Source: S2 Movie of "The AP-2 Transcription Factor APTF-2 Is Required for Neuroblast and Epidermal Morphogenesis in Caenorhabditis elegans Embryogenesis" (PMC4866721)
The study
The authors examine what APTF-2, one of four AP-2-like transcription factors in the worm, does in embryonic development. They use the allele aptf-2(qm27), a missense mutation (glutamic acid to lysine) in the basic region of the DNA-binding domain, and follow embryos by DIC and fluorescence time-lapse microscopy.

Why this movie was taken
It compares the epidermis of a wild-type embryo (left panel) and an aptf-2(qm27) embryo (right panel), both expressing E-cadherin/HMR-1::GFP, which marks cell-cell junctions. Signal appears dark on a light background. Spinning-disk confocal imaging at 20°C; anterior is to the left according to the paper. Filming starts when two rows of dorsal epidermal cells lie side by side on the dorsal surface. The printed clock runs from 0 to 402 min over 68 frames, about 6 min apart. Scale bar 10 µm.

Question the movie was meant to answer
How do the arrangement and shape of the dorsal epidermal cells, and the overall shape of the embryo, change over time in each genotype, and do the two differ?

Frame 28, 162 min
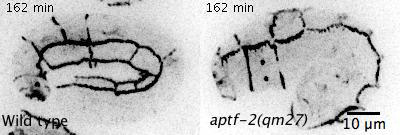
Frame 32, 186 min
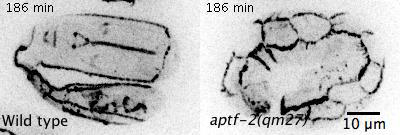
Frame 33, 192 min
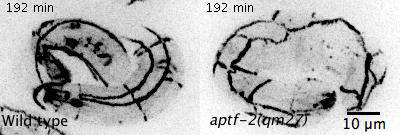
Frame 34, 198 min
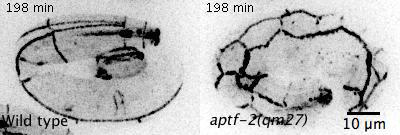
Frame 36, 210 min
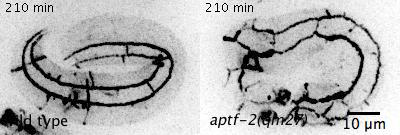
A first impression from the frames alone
One seam-dorsal junction breaks into double rows of HMR-1 puncta, then a thin continuous line is seen beside a ghost arc. Seen: this border is a bristled line at 168 min. At 180 min it is two rough rows of separate puncta, while the adjoining border segments stay thick and continuous. At 186 min a thin continuous line follows the cell, and a separate arc of puncta lies about 2 µm into the dorsal area. The two structures coexist, so a simple focus shift of one line does not easily explain it. Inference: a locally strained junction may shed or internalise cadherin and be remade, or the seam cell may pull back and leave cadherin clusters in the dorsal cell. This may be a weak spot where tension is poorly transmitted.

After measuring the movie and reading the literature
A cell border briefly appears as double dots
At one skin-cell border in one mutant worm embryo, the adhesion-protein line turns into two rows of dots and then a thin line with a fainter arc over about 12 minutes; this is really in the pictures, but the depth data needed to tell a torn junction from a sampling or movement effect are missing, and the imaging effect is only slightly more likely.

The deciding test, the original z-stack at 174-186 min, is not available. What follows separates what is seen from a cause that stays untested. Everything concerns one border in one embryo.

Seam cells join the dorsal epidermis by cadherin junctions that must stay whole while the embryo lengthens (established knowledge). At this border the first reader's description holds. A bristled line at 168 min forks into paired dots at 174, is two rows of puncta at 180, and at 186 is a thin line with a faint arc beside it. Cuts across it find a second row on the border-free side in 1/16, 8/19, 14/20 and 3/18 places at these times, and on the other side in 1/16 and then none of 57. The median gap is 1.2, 1.75 and 1.6 µm, so it widens once and then does not clearly grow. Peak signal drops from 206 to 118 and recovers to 139; summed signal falls about 19%.

Two readings remain close. In the first, about 45%, a steep, curved border in a moving embryo is caught at several places by successive optical slices that are then flattened together. Wild-type S3 shows copied lines and ladders, and in S4 a tail border turns from a bristled line into dots and combs for about half an hour. The Methods mention projections but give no slice timing.

My own measurements weaken the simplest version. The two adjoining borders are doubled in 0/109 cuts, the adjacent seam-seam borders are single on the cuts made, and a rigid-copy test gave no support. A whole-region shift is therefore unlikely; only an effect local to this border fits.

In the second reading, about 38%, cadherin clusters are pulled off a weak border into the dorsal cell. One-sidedness and the preceding bristles fit. The nearest paper opened, PMC5821396, describes such HMR-1 dots in alpha-catenin mutants, and its authors stopped before the 2-fold stage because contractions spoil junction imaging. The similar S4 border fits either reading. Against it are the thin continuous line at 186 min and the absence of actin, catenin or depth data. A fold or a dissolving neighbouring border takes most of the rest; internalisation has no direct support.

The exact sequence was found in 0 of 2 other movies with a junction marker; a similar break-up into dots in 1 of 2. S1 has no such marker. At 210-228 min a single inner border is seen around the tail, but this cell cannot be followed to it. Fig 2C appears to print the 186 min frame without comment. I label it an artefact as the likeliest single reading, not as proven. If real, only the aptf-2 setting would be new. Rows in different slices would mean sampling; both in one slice would mean detached cadherin.

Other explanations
1. Cadherin clusters pulled off a weak seam border into the dorsal cell, about 38%. For: bristles first; one-sided (25 of 57 cuts against 0 of 57 at 174-186 min); neighbours single; published precedent in hmp-1(zu278). The similar S4 border fits this as well as it fits sampling. Against: one border in one embryo; gap does not grow from 180 to 186 min by median; a thin continuous line is present at 186 min; no actin, catenin or depth data; border single later, though the cell is not tracked.
2. Fold, thin sliver of another cell, or dissolving dorsal-cell border, about 14%. For: other dots in the border-free area from 162 min. Against: 1/16 doubled cuts at 168 min.
3. Endocytosis and remaking of the junction, about 3%: no endosome marker, 6-min sampling.
Noise or repeated frame: excluded as a full account (peaks 118-195 over about 42; frame also printed in Fig 2C).

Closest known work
PMC5821396 (opened), nearest: in hmp-1(zu278), HMR-1::GFP borders fragment beyond the 1.5-fold stage, with perpendicular extensions and HMR-1 dots pulled into dorsal/ventral cells. Same: fragmented seam border, bristles, dots on the dorsal side. Different: alpha-catenin mutant, quantified over several embryos, with actin and 0.3 µm slices, and limited to before the 2-fold stage because muscle contraction spoils junction imaging. It cites ripping of seam borders after UNC-94 loss; that paper was not found. Left as new, if real: only the aptf-2(qm27) setting.
PMC8551626 (passages opened): pha-1 mutants with altered junction components; no doubled border in the passages read.
PMC6514414, PMC8278231: titles and openings only.

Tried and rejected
Whole-region motion copy: came out against (adjoining borders 0/109 cuts doubled). Outer arc as rigid copy of the inner line: matches near (-8,-5) px at 180 and (-9,-4) px at 186 min score 15.0, above the null 95th percentile (8.0, 10.2) but below its maximum (28.1, 33.0), and other shifts score higher; undecided, so no support for a shifted copy. Seam-seam border cuts at 174 and 180 min: single peaks, also against motion. Parallel-ridge count: 0.36 in the candidate box at 180 min against 0.19 elsewhere, but below the rest at 174 (0.14 against 0.29) and 186 min (0.11 against 0.23); poorly specific. Polar unwrapping: shows the rows but also picks background. Steady gap growth, claimed in my first draft: dropped, medians are 1.2, 1.75, 1.6 µm.

